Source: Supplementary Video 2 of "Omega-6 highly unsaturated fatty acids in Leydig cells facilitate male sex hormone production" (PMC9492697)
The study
The authors use knockout mice to ask what the enzyme FADS2, a fatty acid desaturase needed to make highly unsaturated fatty acids, does in the mouse testis. Knockout males and wild-type littermates were weaned at 3 weeks and fed a defined diet (AIN-93G), chosen to contain essential fatty acids but no highly unsaturated ones, so that these had to be made by the animal itself.

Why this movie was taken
It is part of the description of the reproductive state of the knockout males. It shows sperm from FADS2−/− mice; the companion Supplementary Video 1 shows sperm from FADS2+/+ mice. Single panel, greyscale, with sperm appearing bright on a dark background; no fluorescent marker is mentioned. The file has 900 frames. The main text does not give the imaging method, frame interval, total duration or scale, and no clock or scale bar is visible in the first and last frames.

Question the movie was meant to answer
What is the motility of sperm from FADS2−/− mice, and what do these sperm look like?

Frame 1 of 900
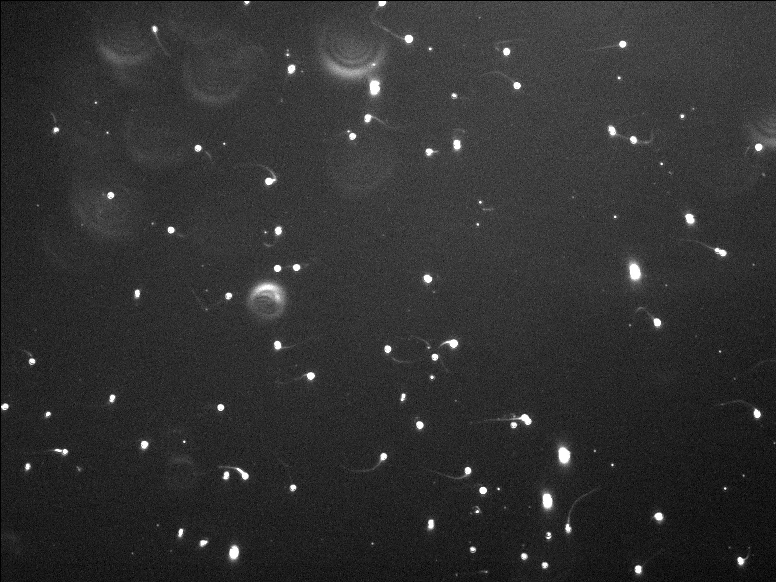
These cells are sperm from FADS2−/− males, suspended in fluid. A normal mouse sperm has a compact, sickle-shaped head carrying condensed DNA and an acrosome. Behind it, a mitochondria-packed midpiece leads into a long flagellum, where dynein motors slide microtubule doublets to send bends toward the tip and push the cell forward. FADS2 desaturates dietary linoleic and α-linolenic acids on the way to highly unsaturated fatty acids such as DHA and n-6 DPA, which are abundant in germ-cell membranes. In other work, losing this supply disrupted acrosome formation and head shaping in spermatids. On this diet the knockouts can neither make these lipids nor eat them, so the movie asks what sperm form without them and whether they swim.

Here many cells carry rounded, compact heads with no evident hook. Short or curled tails trail from some, while many bodies show no traceable flagellum. This fits failed head elongation and faulty tail assembly, but scattered light appears to make the contrast, so glare can round off a head and thin or out-of-plane tails can vanish. Some tailless bodies may be detached heads or shed immature germ cells. Bent flagella could be beating or fixed in shape; one frame cannot distinguish these, so motility remains open.

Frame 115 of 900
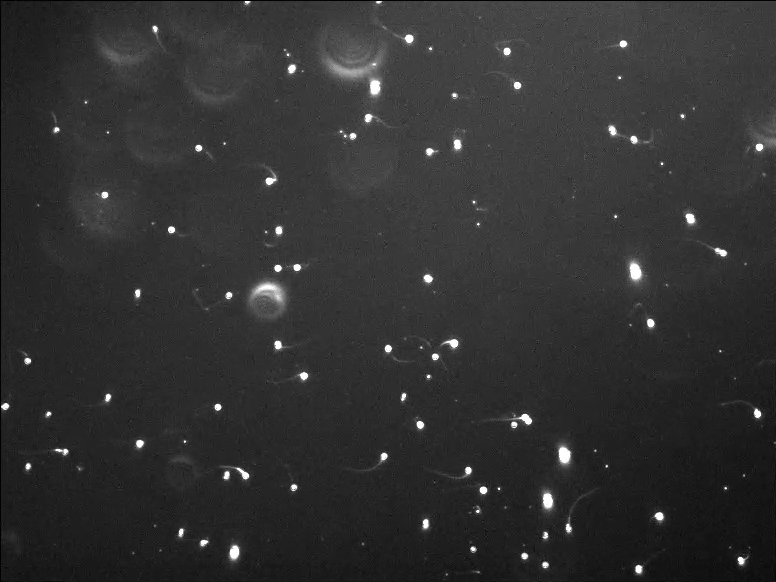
These sperm are not swimming: flagella hold their bends and no cell makes head-first progress of its own. The curved tails near the bottom and right edge keep nearly the same arcs throughout, which answers the earlier question for most traceable cells: their bends look fixed, not caught mid-beat. A working axoneme would send bends along the tail and change its outline between frames, although very fast or tiny twitches could be missed, and a few faint tails are too dim to judge.

Some cells do creep, but slowly and in the same direction as tailless bodies and small debris. At least two of them travel with the tail leading, so fluid drift carries them. Many neighbours stay put, probably because they stick to the glass.

Stalled dynein motors, poor ATP supply or a misbuilt axoneme could each cause this, as could dead cells; the movie cannot separate them. The compact, rounded heads have not changed.

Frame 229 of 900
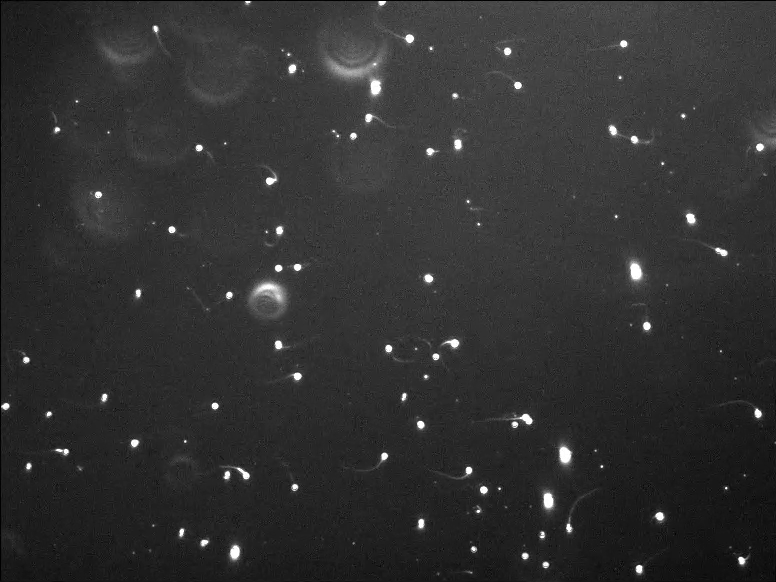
The sperm still make no headway: what movement there is remains passive drift. Tailed cells, tailless bodies and specks all creep much the same way, and the fastest specks outpace every drifting sperm I can follow. One sperm keeps travelling tail-first with its flagellum nearly straight, the reverse of propulsion. Most long, curved tails keep the same arcs and their heads stay put, consistent with adhesion to the glass.

The sharply kinked flagellum beside the large out-of-focus round body does not bend. Its fold stays near a right angle while a drifting speck slides past its free tip, which could be mistaken for the tail opening. A small bright spot sits exactly at the fold and moves with neither speck nor fluid, so it probably belongs to the tail, perhaps a retained cytoplasmic droplet, though stuck debris would look the same.

The drifting hook-tailed sperm does change: the part of its tail nearest the head swings by about 20° from leaning downstream to standing across the drift, and the hook goes with it. A stiff, inactive cell slowly turning in the flow would do this; a feeble bend cannot be excluded.

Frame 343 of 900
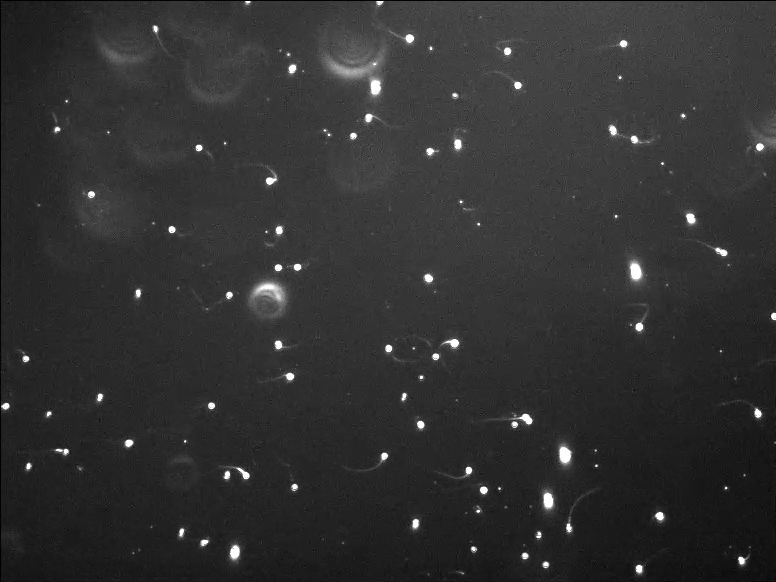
The sperm remain immotile, and having a tail gives a cell no advantage in movement. Two drifting tailed sperm, one moving tail-first and one carrying a hooked tail, cover about the same distance as a tailless body and less than the fastest specks, almost all in one direction and at a fairly steady pace. If flagella were adding thrust, tailed cells should pull ahead or change course. The spread in speeds probably reflects height above the glass, since fluid slows near a surface.

The hook-tailed sperm keeps turning as it drifts. Its tail now leans upstream, about 30° further round than at the last note, while the free end still hooks back to the same side. Turning without a change in the sense of the bend points to a stiff cell rotating as a whole, although this view cannot say what torque turns it.

The sharply kinked tail keeps its angle, which favours a fixed deformity over a slow beat. One anchored sperm shows more of its flagellum, trailing downstream from a still head; a limp tail settling with the flow or coming into focus would explain that, and no bend travels along it. Heads stay compact and rounded, with no hook resolved.

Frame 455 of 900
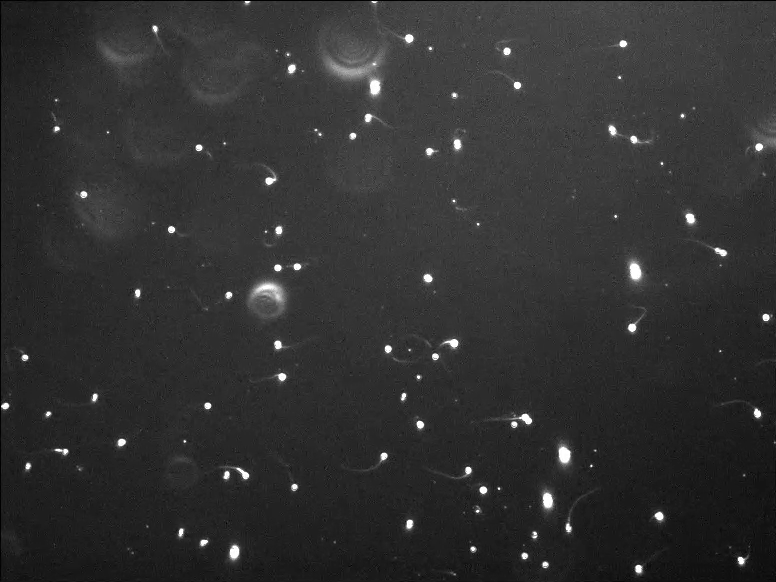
The sperm are still carried rather than swimming. Drifting cells, including the tail-first sperm and the one with a hooked tail, move at a steady pace in the same direction as before, about as far as several rounded bodies without a clear tail. The smallest specks again go slightly farther. No drifting cell shows the bursts of speed or the wobble that intermittent beating would cause. The one change of heading is the hook-tailed sperm's slow turn: its tail tilts roughly 20° further upstream with the hook itself unchanged, as a stiff body rotating would.

The sharply kinked flagellum holds its angle, supporting a fixed deformity. One anchored sperm reveals more of its tail, but this one points upstream, so limp settling with the current cannot explain every such change. The tail probably tilted into focus; a slow active bend is less likely because no wave travels along it.

Faint tails can be traced on at least three drifting bodies that had looked tailless, so the apparent number of tailless bodies overstates true flagellar loss. All three tails lead the way downstream, so these sperm too are travelling backwards and cannot be driving themselves.

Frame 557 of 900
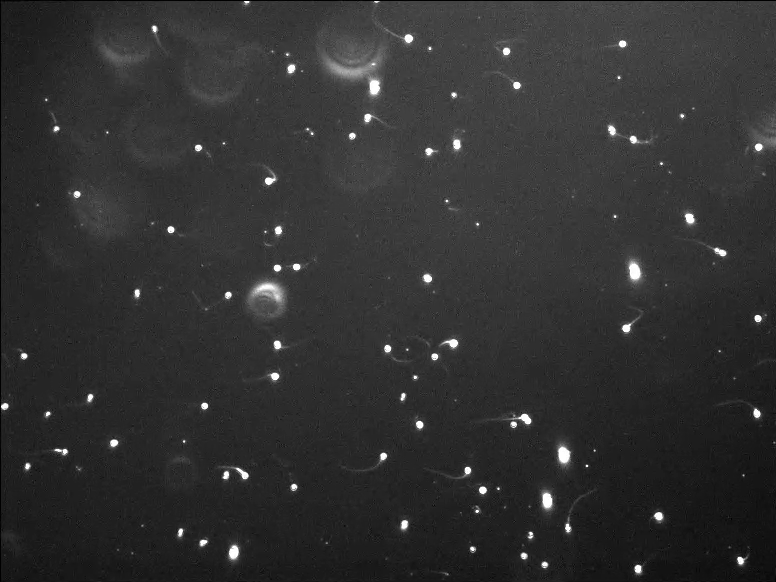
The sperm remain passive, with no late onset of swimming. Tailless bodies, the hooked-tail cell and the tail-first sperm all drift steadily in the same direction as before over similar distances, while one small speck travels farthest. Another sperm, with a faint straight tail, also moves tail-first, so tail orientation still does not set direction.

The anchored sperm beside the large out-of-focus round body keeps a sharp V in its flagellum. The segment between kink and head becomes easier to trace while the angle holds, so this is more likely a clearer view of a stable fold than bending. Elsewhere, some long tails show more of their length and one beside a still head fades, consistent with passive tilting through focus. None develops a travelling wave.

A short curved filament also drifts with a tiny bright point, keeping roughly the same shape. It could be a broken flagellar piece, but a small or partly out-of-focus sperm would look similar, so head–tail separation is only a possibility.

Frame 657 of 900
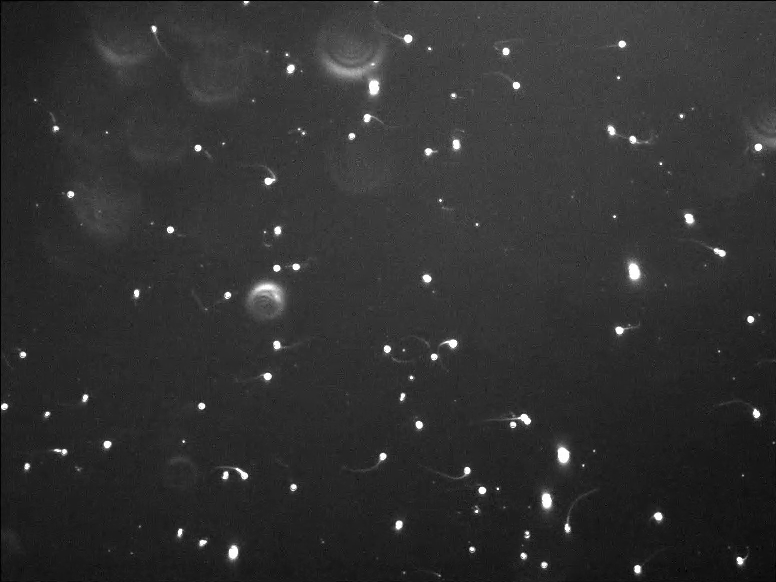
The sperm still do not swim, and the largest change is the continued turning of one cell as the fluid carries it. The hook-tailed sperm's flagellum swings further down toward a fully trailing position, and it now looks shorter, with only the tip showing the hook. The cell is therefore probably also tipping out of the plane of view rather than straightening its tail. Its head drifts about as far as the tail-first sperm and only slightly farther than rounded bodies without a clear tail. A stiff, bent cell tumbling in the shear near the glass would give this one-way change in outline. A single slow active bend remains possible, but it brings no thrust or change of course.

The V-shaped flagellum keeps its angle, and the straight-tailed sperm still moves tail-first. The short curved filament and its bright point travel together, so they are probably joined, though whether this is a tail fragment or a poorly focused small sperm remains unclear. Several anchored sperm show a little more tail beside still heads, consistent with passive tilting rather than renewed beating.

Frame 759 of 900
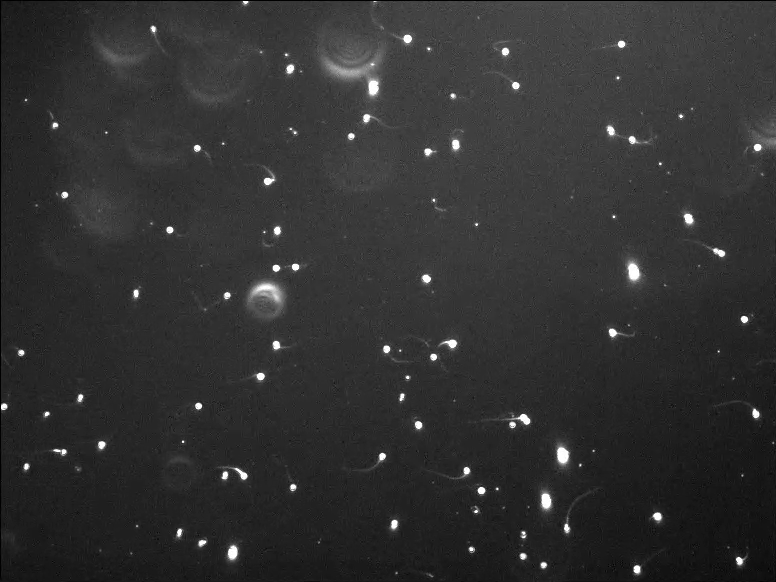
The sperm remain immotile, and fluid around their flagella shows no sign of being stirred. A speck passing through the loop of tails between several stationary heads creeps along the common drift line. A beating flagellum should jostle it or sweep it aside, although feeble, local flow could escape notice.

The tail-first sperm, the hook-tailed cell and several rounded bodies still drift similar distances, and a small speck again leads. The hooked tail now trails straight behind its head with only the tip turned up. It has passed through the trailing position by about 30° without swinging back, which fits a cell tumbling passively better than a repeating beat. The V-shaped flagellum keeps its fold.

One short-tailed sperm behaves differently: its head creeps obliquely across the drift, very slowly and steadily, and its tail moves with it while appearing to shorten. A cell dragged on a loose attachment, or an eddy at that spot, would explain this. The motion is not along the drift line, so flow alone is a weaker account of it, but the pace is a fraction of the drift and no bend passes down the tail.

Some anchored tails show more length while another, beside a still head, shortens, as expected if inert tails tilt through focus. The compact heads are unchanged.

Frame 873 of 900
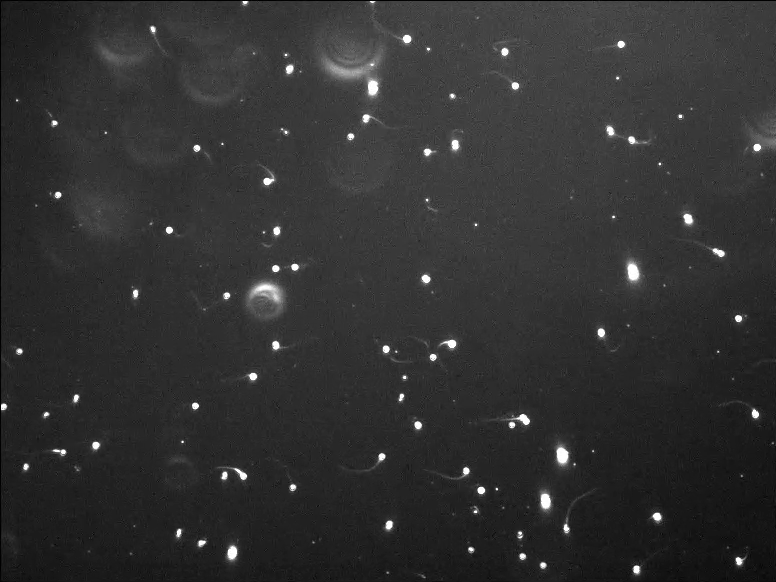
The sperm still show no beating, but the hook-tailed cell gives the one movement that drift does not fully explain. Its flagellum, trailing behind the head at the last note, swings another 50° or so until it hangs below, faster than in any earlier interval. As it comes back into the plane of view the hook reappears, with the stretch from head to fold as long as it was before the cell tipped and the bend still turning the same way. The cell has therefore rotated nearly half a turn since the start with its tail held stiff, and no bend has passed along it.

During the fastest part of this turn the head, now leading, briefly moves half again as fast as before and outruns even the fastest specks, then falls back to about its usual pace. No other drifting cell I can follow speeds up at that time, so a surge in the fluid is unlikely. The head may be moving into a faster layer or freeing itself from light contact with the glass as the cell tumbles; a brief, weak thrust cannot be excluded.

The V-shaped flagellum stays folded, and anchored heads hold still while some tails become more traceable. The compact heads show no evident hook. The knockout sperm therefore show no convincing swimming, but whether their motors, energy supply, axonemes or viability failed remains unresolved here.

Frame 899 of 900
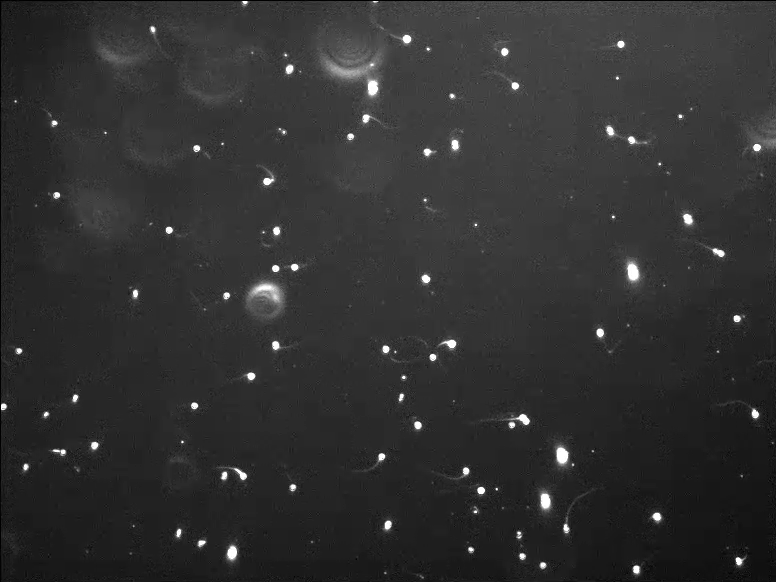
The sperm remain immotile through the end, and only drift continues. The hook-tailed cell has almost stopped turning: its tail hangs below the head in an angular V, only about 5° further round than at the last note, and the fold has neither opened nor closed visibly. A stiff, misshapen tail would hold its bend in this way, although its outline becomes faint. Its head drifts about as far as the tail-first sperm and only slightly farther than several rounded bodies, so the burst of extra travel noted earlier was not sustained. This weakens the case for thrust, although the interval is short.

Anchored heads stay put, and the folded flagellum beside the large round body keeps its angle where it can be traced. Many tails look shorter or fainter only because fine detail is smoothed away in the last frame, so this is not tail loss or retraction.

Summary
A sperm swims when dynein motors slide the flagellum's microtubule doublets and send bends toward the tip. Without FADS2, and on a diet lacking highly unsaturated fatty acids, the male cannot supply his germ cells with lipids such as DHA. These knockout sperm have compact, rounded heads and tails that are curved, kinked or hard to trace, and none visibly beats. No clock is shown, so times are frame numbers. From frame 1 to 899, most cells stay put, probably stuck to the glass, while others drift one way with tailless bodies and specks. At least four drifting sperm travel tail-first, the reverse of flagellar propulsion. A V-shaped flagellum keeps its near right-angle fold, marked by a bright spot. A drifting hook-tailed sperm rotates almost half a turn, its tail leading at frame 1, upright by 229, trailing by about 759 and hanging below by 899. Its bend always turns the same way, which suggests a stiff cell tumbling in the flow. Its head briefly outran the specks after frame 759, but this did not last.

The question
The movie answers the motility part clearly for traceable cells: these sperm show no convincing motility. In the wild-type companion movie many sperm beat and swim in all directions; about half of the bright sperm stood in a newly occupied place after 40 frames, against about 0.1% of bright bodies here. That comparison assumes similar frame intervals. Tiny or very fast twitches, and faint tails, cannot be judged. Two exceptions stay open: the hook-tailed cell's brief gain, and one short-tailed sperm creeping slowly across the drift. Morphology is answered partly. The bright bodies are rounder than in the wild type (median length about 1.2 times width, against 2.6), but the wild-type value includes bright midpieces, and glare hides the hook there too. Some stuck wild-type sperm also hold curved, still tails, so a static curve alone is not a knockout trait. Many bodies look tailless, though some proved to carry faint tails. One preparation per genotype cannot identify the cause or exclude death or handling damage.

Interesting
1. The V-shaped flagellum keeps its angle, with a bright spot at the fold. Other mutant mouse sperm fold into a V or hairpin at the midpiece–principal piece boundary, with a disorganised annulus, retained cytoplasmic droplets and osmotic swelling (PMC5095606). I am fairly sure the fold is stable, but unsure of its cause or of what the spot is. Detergent should relax a swelling-driven bend; electron microscopy and annulus (septin) staining would test the junction.

2. Flagella hold their curves without beating. Dead cells, low ATP or a faulty axoneme would all fit. I am confident that no beating is evident, but cannot choose a cause. Viability dye, an ATP assay, and adding ATP to demembranated sperm would separate these; axoneme cross-sections would reveal structural defects.

3. Several bright bodies sit in close pairs, and some heads have a second spot beside them. Pairs could be sperm stuck together or incompletely separated germ cells; a neck spot could be retained cytoplasm or a coiled tail. Mouse sperm that cannot load DHA into phospholipids keep excess cytoplasm around the head (PMC5519358), but some wild-type sperm in the companion movie also carry spots near the neck. Confidence is low. DNA, acrosome and membrane stains, with electron microscopy, would distinguish them.

